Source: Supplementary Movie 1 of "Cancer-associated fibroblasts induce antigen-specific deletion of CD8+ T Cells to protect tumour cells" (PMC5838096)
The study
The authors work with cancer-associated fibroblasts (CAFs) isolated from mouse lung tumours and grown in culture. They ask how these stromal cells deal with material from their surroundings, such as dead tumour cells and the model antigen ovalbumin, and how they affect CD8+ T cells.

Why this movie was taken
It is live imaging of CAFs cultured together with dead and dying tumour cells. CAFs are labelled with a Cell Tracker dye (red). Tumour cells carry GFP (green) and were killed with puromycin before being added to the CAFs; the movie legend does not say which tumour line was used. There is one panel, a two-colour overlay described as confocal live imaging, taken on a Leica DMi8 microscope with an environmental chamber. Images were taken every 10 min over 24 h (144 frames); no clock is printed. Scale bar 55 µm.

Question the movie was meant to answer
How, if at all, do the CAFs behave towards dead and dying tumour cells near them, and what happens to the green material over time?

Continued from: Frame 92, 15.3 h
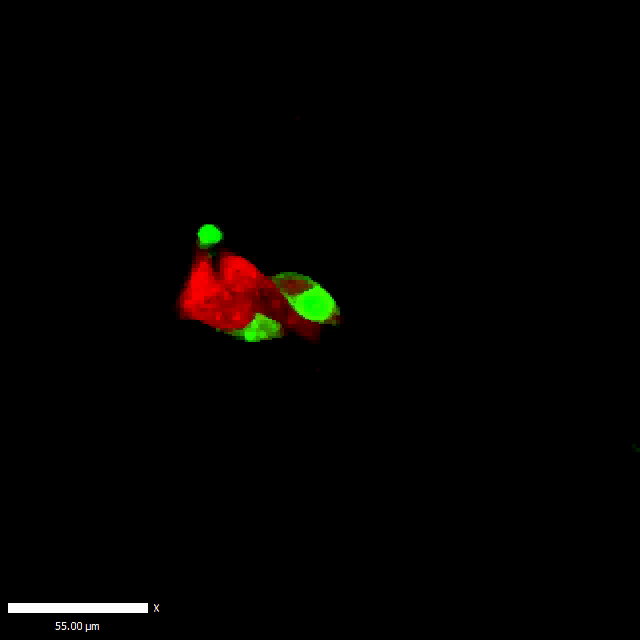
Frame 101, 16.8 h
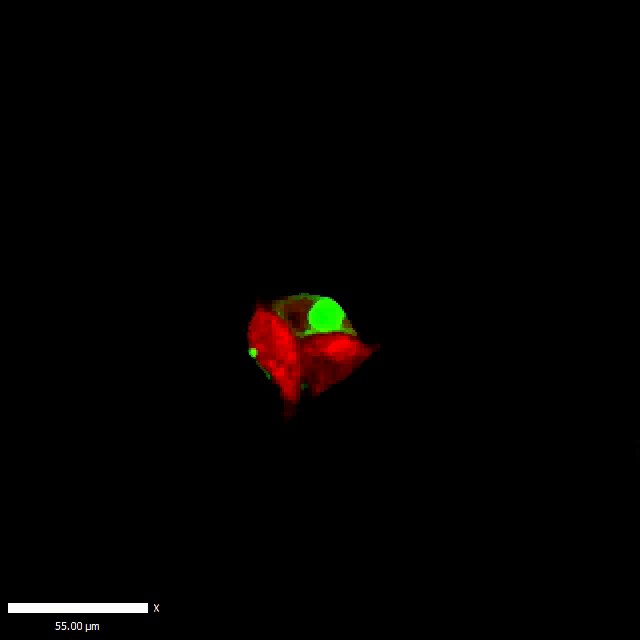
The CAFs stretch into a chain until the upper one loses its far anchorage and recoils onto its partner, taking the smaller tumour cell with it. The upper CAF lengthens as its tip grips ahead, taking the pair from a compact group to about 100 µm, then between 16.4 and 16.6 h its tip springs back roughly 40 µm. Adhesions probably failed under actomyosin tension, while the broad lower CAF held.

The smaller tumour cell vanishes at 15.4 h, reappears about 20 µm away beside the upper CAF at 15.6 h and keeps moving with it. It dims and recovers by 16.4 h, which favours movement through the focal plane over digestion. In the recoil step a GFP piece of similar size and lobed form turns up about 40 µm away, still beside the CAF that sprang back, so the cell is probably attached to it and towed. It is out of view by 16.8 h.

The flank GFP mass thins into a film as the CAFs elongate, then persists as a strip with a 3 µm bead, so it may be a tethered extension.

The dense GFP mass is a sphere about 13 µm across, close to its size at the start, inside a GFP-rimmed compartment with faint Cell Tracker. It could be condensed GFP in a tumour cell containing leaked dye, or cargo in a thin CAF, which its constant size does not favour.

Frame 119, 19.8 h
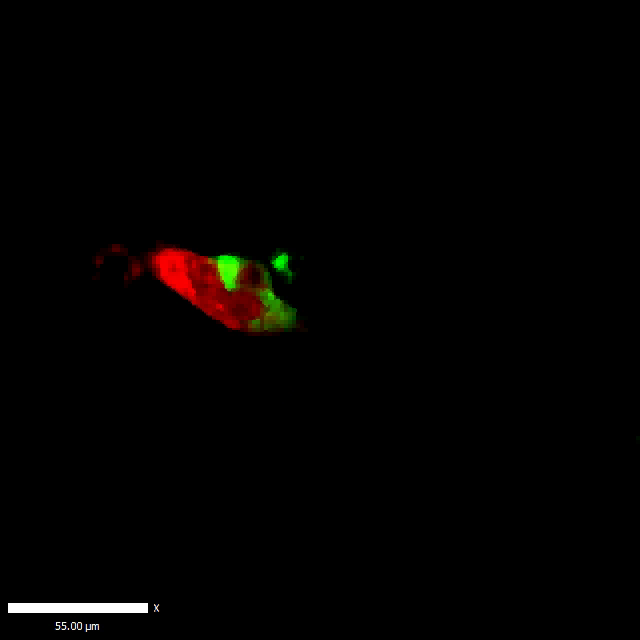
The two CAFs tug the large GFP body between them, and then a thin GFP-bearing layer spreads around one CAF, so the visible wrapping runs opposite to engulfment by a CAF. By 17.8 h the CAFs have parted into a chain about 90 µm long, with the body held on one of them; it bridges both by 18.3 h. Between 19.0 and 19.1 h one CAF loses its outer grip, probably under actomyosin tension, recoils onto the body and rounds up. From 19.3 to 19.6 h GFP reaches along both sides of this rounded CAF as thin strips, and by 19.8 h a dimmer, mottled GFP region lies beyond it. The CAF's own body keeps Cell Tracker and shows no GFP. A spreading tumour cell could do this, or soft tumour material squeezed between contracting CAFs; overlap in depth is not excluded.

The dense GFP mass alternates between a sphere and a wedge, as expected of soft material under actomyosin-driven squeezing, while its GFP-rimmed oval stays beside it. Both CAFs show probable nuclei of their own, so I favour a separate tumour cell over cargo inside one CAF. By 19.8 h the pair has swept the dense mass about 30 µm. A separate GFP piece, present since 19.1 h, moves only about 6 µm from 19.3 h, so it is not firmly towed; it may be a shed extension or the smaller tumour cell returning. The dense mass looks smaller, but shape or focus could explain this without digestion.

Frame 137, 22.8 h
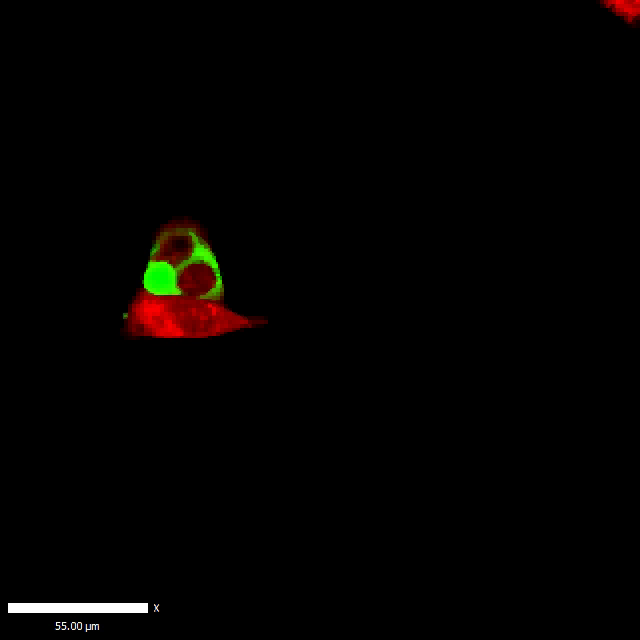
The large GFP body and the CAF it wraps now move as a single unit, but the wrapped CAF has not visibly taken up GFP. At 20.3 h this CAF is still a distinct Cell Tracker body beside the GFP, with a brighter patch at its edge at 21.0 h. That signal then fades toward the faint Cell Tracker of the surrounding GFP region, and by 22.8 h a smooth oval about 15 µm wide remains, rimmed by GFP beside the dense sphere and a darker, vacuole-like pocket. It could be the CAF's rounded body or only its nucleus. No GFP is detectable within the oval; free GFP can enter nuclei, so this slightly favours a separate CAF enclosed or overlain by a thin tumour cell. Fusion, or a CAF holding the dense mass in a phagosome with leaked GFP around it, would look similar, and the fading dye would fit shared cytoplasm or a thinning cell.

The other CAF rounds, respreads and stays attached. The pair turns together by roughly three quarters of a circle from 20.8 h, probably driven by its traction.

The sphere is about 13 µm across, the size it had before any CAF touched it, so its earlier shrinkage was probably deformation. It remains at the display's ceiling, so digestion is not evident, although a moderate GFP loss would be hidden. The separate GFP piece disappears by 21.3 h, its fate unknown.

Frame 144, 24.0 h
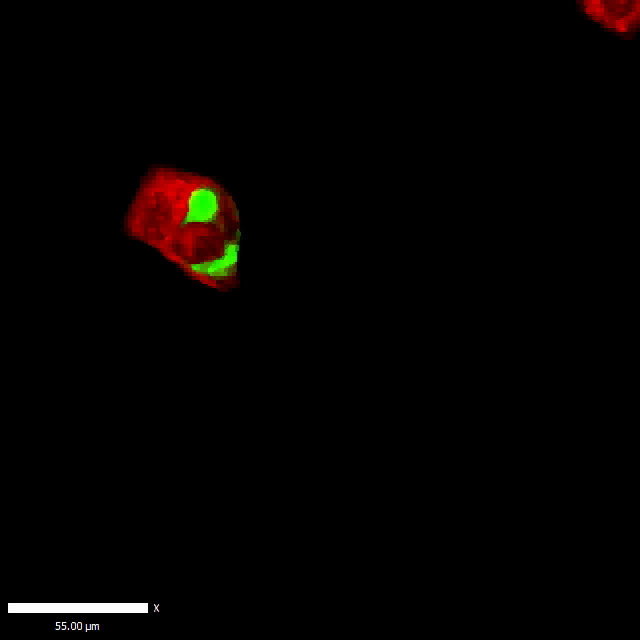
The neighbouring CAF loses its outer grip and folds around the GFP-containing unit, the closest the movie comes to a CAF enclosing tumour material, without proving it. Its long process persists until 23.2 h. By 23.5 h it has drawn in while the unit moves and turns, probably because adhesions released under actomyosin tension. The dense GFP mass ends about 33 µm from its 22.8 h position. By 24.0 h Cell Tracker borders the mass on several sides, bright on the folded CAF's side and faint where the signal belongs to the unit itself, and a thin CAF arm runs beneath the unit. Two nuclear ovals are visible, so the group remains at least two cells.

The diffuse GFP thins around the former dark pocket and gathers in a crescent at the far end. The dense mass becomes a teardrop about 11 µm wide, which fits squeezing. Its tapered base means it could still join the diffuse GFP and need not lie in a sealed phagosome.

Displayed GFP stays at its ceiling, so digestion is not shown and a partial loss cannot be excluded. Over 24 h, CAFs persistently attached to, deformed and carried this tumour material; whole-body uptake remains inseparable from overlap, wrapping or fusion, and uptake of small fragments may be too fine to see here.

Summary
Cancer-associated fibroblasts migrate by gripping the substrate, stretching under actomyosin tension and recoiling when adhesions fail, and here that machinery came to act on tumour material. For about 7 h the CAFs moved apart, re-formed transient links and rounded up (4.7 and 6.7 h) without capturing tumour cells; the smallest one, within 2 µm of a CAF at the start, drifted away. From 7.2 h the lower CAF held the large GFP body. A second CAF joined by 8.4 h, and the pair rolled, hauled and deformed the body, which enlarged on contact and stretched into a 45 µm spindle by 10.7 h. A dense GFP mass 11 to 15 µm across was there from the first frame and kept about that size, apart from brief deformation. At 14.3 h it was still a dome against a CAF, with GFP also on the pair's opposite side. The smaller tumour cell, barely moving until touched at about 15 h, then followed one CAF, probably through its 40 µm recoil at 16.6 h, and was lost from view. From 19.3 to 19.6 h a thin GFP layer spread around a rounded CAF. By 24.0 h the other CAF had folded around this unit.

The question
The movie answers this partly. CAFs made lasting contact with one tumour body and carried and deformed it for over 16 h; the untouched cell at 2.7 h, the flattened interface at 8.4 h and the dome at 14.3 h show the progression. Whole-body engulfment is possible but not shown: no cup closed around the dense mass, which kept its pre-contact size, and at 19.6 h it was tumour GFP that bordered a CAF. A single overlay without depth cannot separate uptake from overlap, wrapping or fusion. GFP was redistributed, but the dense mass sat at the display's ceiling throughout, so digestion was neither shown nor excluded. The paper's companion 3D movie of fixed CAFs shows small, separate GFP puncta within CAFs after 24 h; fragments that small may be missed here. Early neglect and the few contacts seen give no evidence of homing.

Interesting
First, the large GFP body enlarged when touched, elongated and extended strips that shortened again (7.4 to 16.8 h). It may have been a dying but still contractile cell, or soft material pulled by CAFs. I am unsure; a viability dye and an actin reporter in the tumour cells, with and without CAFs, would separate these.

Second, the GFP layer around a CAF by 19.6 h, and that CAF's fading Cell Tracker by 22.8 h, could mean a tumour cell spreading over or enclosing a CAF, fusion, or simple overlap. In other cell-in-cell events either partner can start the process (PMC8534218). Confidence is low; z-stacks with separate nuclear and membrane markers for each cell type, plus a lysosome marker, would test it.

Third, the CAFs separated repeatedly before contact but stayed largely together afterwards, briefly parting into a chain across the GFP body. Shared cargo may hold CAFs together. This is one pair, so chance is possible; comparing pair lifetimes with dead cells, inert beads or no cargo would test it.

